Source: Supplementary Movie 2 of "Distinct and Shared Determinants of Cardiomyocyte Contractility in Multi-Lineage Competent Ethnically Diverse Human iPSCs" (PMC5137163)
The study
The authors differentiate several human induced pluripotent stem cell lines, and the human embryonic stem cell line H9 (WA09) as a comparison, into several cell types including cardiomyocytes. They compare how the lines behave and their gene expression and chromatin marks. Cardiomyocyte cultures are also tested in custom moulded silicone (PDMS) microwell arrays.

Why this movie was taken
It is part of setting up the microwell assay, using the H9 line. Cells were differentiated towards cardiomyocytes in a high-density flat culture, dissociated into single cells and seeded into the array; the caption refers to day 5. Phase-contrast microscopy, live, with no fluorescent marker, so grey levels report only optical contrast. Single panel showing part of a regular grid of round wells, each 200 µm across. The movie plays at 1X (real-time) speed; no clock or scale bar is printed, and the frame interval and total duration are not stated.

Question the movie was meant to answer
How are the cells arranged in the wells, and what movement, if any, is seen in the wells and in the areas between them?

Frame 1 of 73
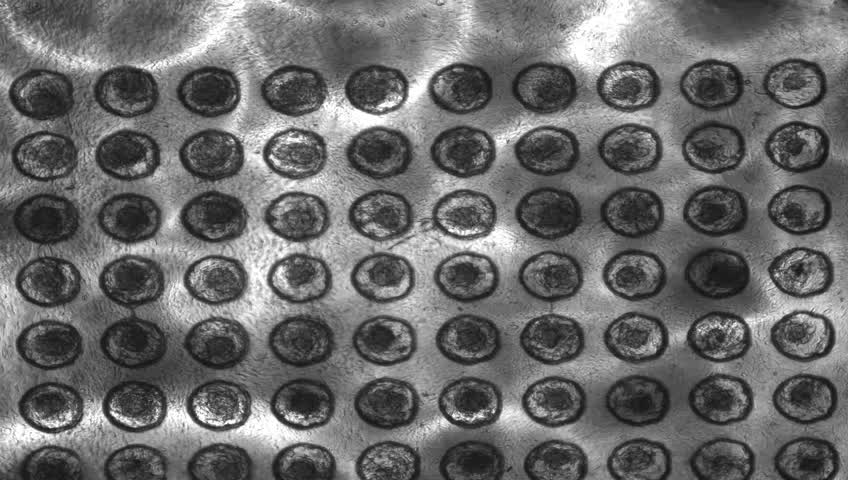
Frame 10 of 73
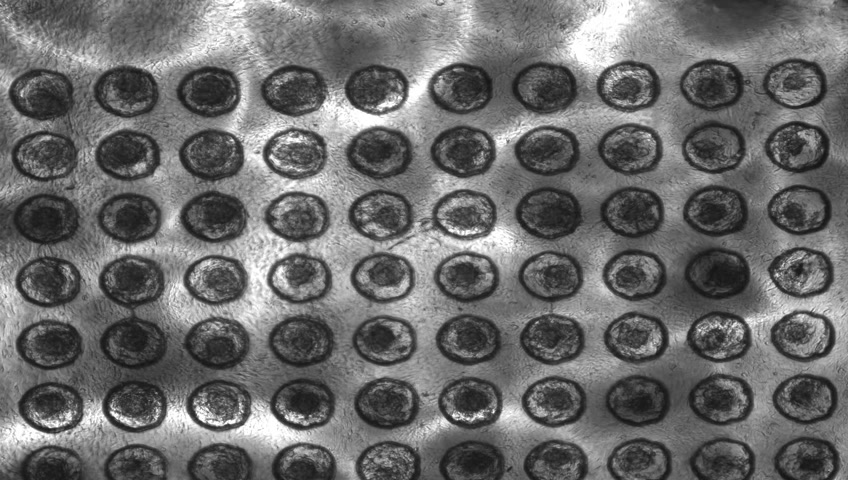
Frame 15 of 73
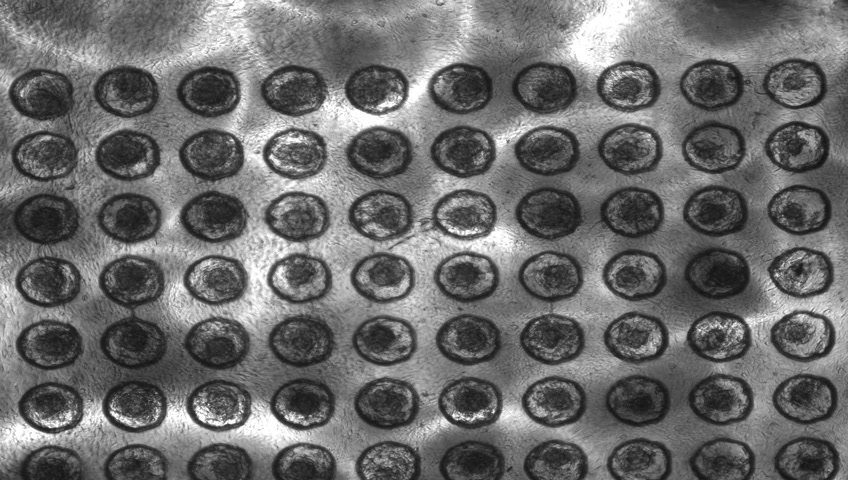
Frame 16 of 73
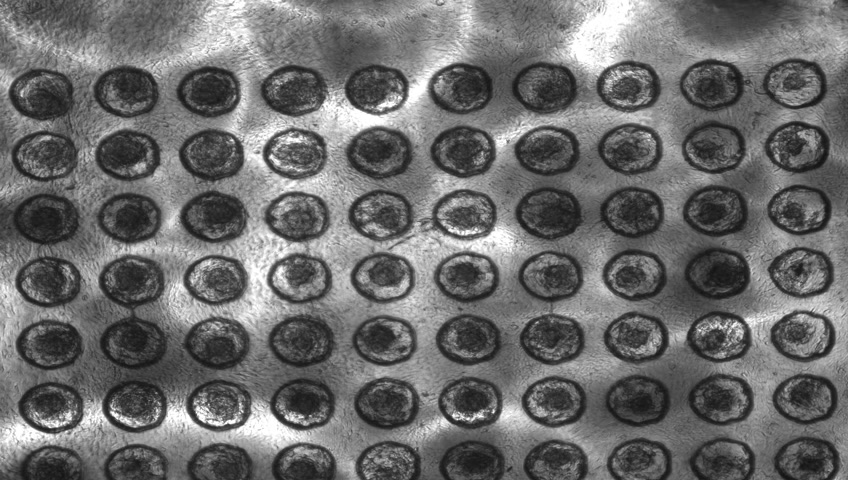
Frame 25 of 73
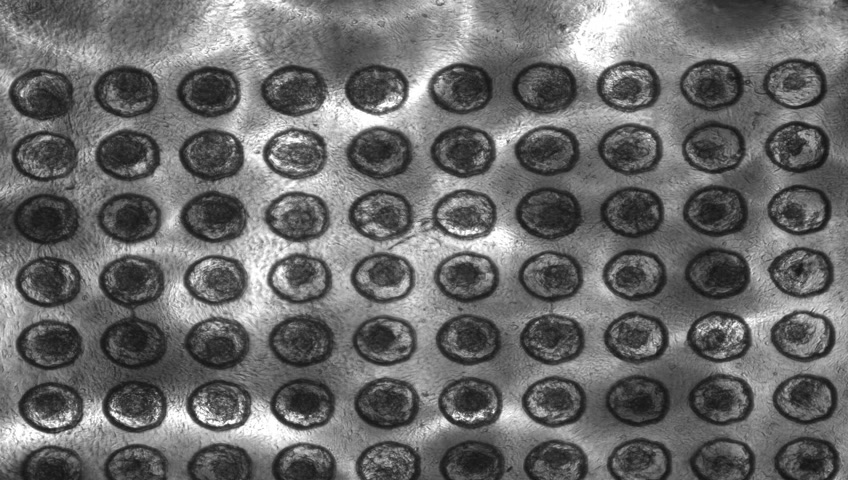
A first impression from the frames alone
Aggregates in separate wells share beats locally, and the sharing fades over a few wells. Seen in frames: core twitches tend to occur in the same frame in neighbouring wells, and this agreement is gone about four wells away (earlier analysis: mean neighbour correlation about 0.5, near zero at four wells), while well walls hold still. Established: cardiomyocytes synchronise through gap junctions and can be linked through non-muscle cells or by shared strain. Inference: wells meant as separate compartments are partly coupled across the plateau, probably by thin cell bridges. If so, the wells are not independent replicates in an assay that scores beating well by well. The still walls argue weakly against strain passing through the silicone.

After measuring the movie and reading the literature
Heart-cell clusters in separate wells beat together
In a grid of tiny wells meant to hold separate clumps of lab-grown human heart cells, the clumps that beat clearly share one irregular rhythm over patches of several wells, so a well's beat is not independent of its neighbours; what links them was not tested.

Clusters in this microwell array do share beats locally. What cannot be tested from the movie is why: there is no calcium signal, no blocker, no cut plateau and no washed array to compare, and no delay could be resolved.

Of 70 wells, 31 beat clearly enough to score, and 30 of these fall in a group of two or more. Adjacent wells agree at 0.59 on average, falling to 0.12 at four wells, against a chance limit of 0.08 for neighbours. Thirteen of 26 adjacent pairs exceed 0.6. The movie has real contaminants, bumps every twelve frames and moving out-of-focus shading, and by simple frame differences the still walls agree better than the cores. Removing them shrinks the numbers but leaves the fall with distance.

The first reader's fade is partly an average over patches. Groups defined in the first part of the movie predict the second, beyond all 1000 time-shifted controls. Inside a patch, wells three to four apart still agree at 0.43, against 0.02 across patches. Four adjacent pairs are unrelated, but nine are intermediate, so most borders are not sharp. The zoomed companion movie repeats the local sharing, with 14 of 17 adjacent pairs above 0.6, but shows no silent border.

Tissue on the plateau visibly moves with the beat in places. Under a strict test this holds for 9 of 13 strongly synchronous pairs and none of nine intermediate ones. Against a simple bridge account, four synchronous pairs show no moving bridge, and three of four unrelated pairs sit just above the same limit. In the column-3 patch, 11 of 15 beats involve both halves and four involve only one, though I chose that split after seeing the traces and one of the four lies in a shading window. Partial beats also occur in the companion movie. This favours excitable tissue with weak links over passive pulling, which is not excluded.

The paper supplies the anatomy: over-seeding lets a cell layer form between wells, drawn in Fig. 4b beside a washed version. That this movie is the unwashed version is my inference. The passages, figures and legends I opened do not compare timing between wells. The legends count contractile wells one by one; in these two H9 movies a well could be driven or pulled by its neighbours. Washed arrays and other lines were not tested.

Heart cells in neighbouring chambers are known to synchronise through cell bridges. What remains new is its unplanned appearance across a well-by-well assay.

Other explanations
1. Passive pulling through tissue: a few contractile wells or strands drag others. Explains the moving strands and the lack of measurable delay; fits poorly with full-size beats several wells away and with whole halves dropping out. About 15-20% as main cause; not excluded by phase contrast.
2. Strain through silicone triggering neighbours: beat-minus-rest images show no obvious ring displacement, and near-silent adjacent pairs argue against a plain distance rule, but those are only 4 of 26 and absent from movie 3; my rigid-motion measure was too insensitive to exclude small strain. About 7%.
3. Shading or codec artefact as whole cause: about 3%. It lowers the numbers but patches keep different timings within the same frames, half-to-half prediction survives wall regression, and movie 3 survives it too.
4. Chance agreement of similar rates: under 2%, from time-shift nulls and irregular intervals.

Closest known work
Nearest: PMC517946 (opened, selected passages): neonatal rat heart cells in adjacent agar chambers synchronise after touching through a microchannel. Same: compartments coupled by a cell bridge. Differs: designed channels, few cells.
PMC3123623 (opened, selected passages): cardiomyocyte networks joined by fibroblasts synchronise and sometimes lose and regain it. Same: non-myocyte links, intermittent sharing. Differs: engineered single-cell lines.
PMC8178324 (opened, selected passages): attached cardiomyocyte clusters synchronise and revert on separation; direct contact.
PMC8313529 (opened, selected passages): human spheroids pressed between plates synchronise mechanically, not permanently; supports the passive or mechanical rival.
PMC10920281, PMC9901774, PMC13405318: search openings only.
Left as new: unintended multi-well beat patches in a microwell array used to score wells one by one. None found in 7 searches of open papers, which match titles and abstracts only.

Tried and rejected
Rigid per-well displacement: core and wall both about 0.03-0.04 px, misses visible beating. Raw frame-difference correlation: walls exceed cores. Family-wise single-pair threshold: 0.97 with 47 frames, 3 pairs pass. First beat-detection script failed on indexing, rerun. Lag within patches: unresolved. First gap test used the flanking wells' own waveform and a box filter, partly circular; replaced by the strict test, which cut supported synchronous pairs from 11 to 9 of 13. Near-silent borders sought in movie 3: absent.

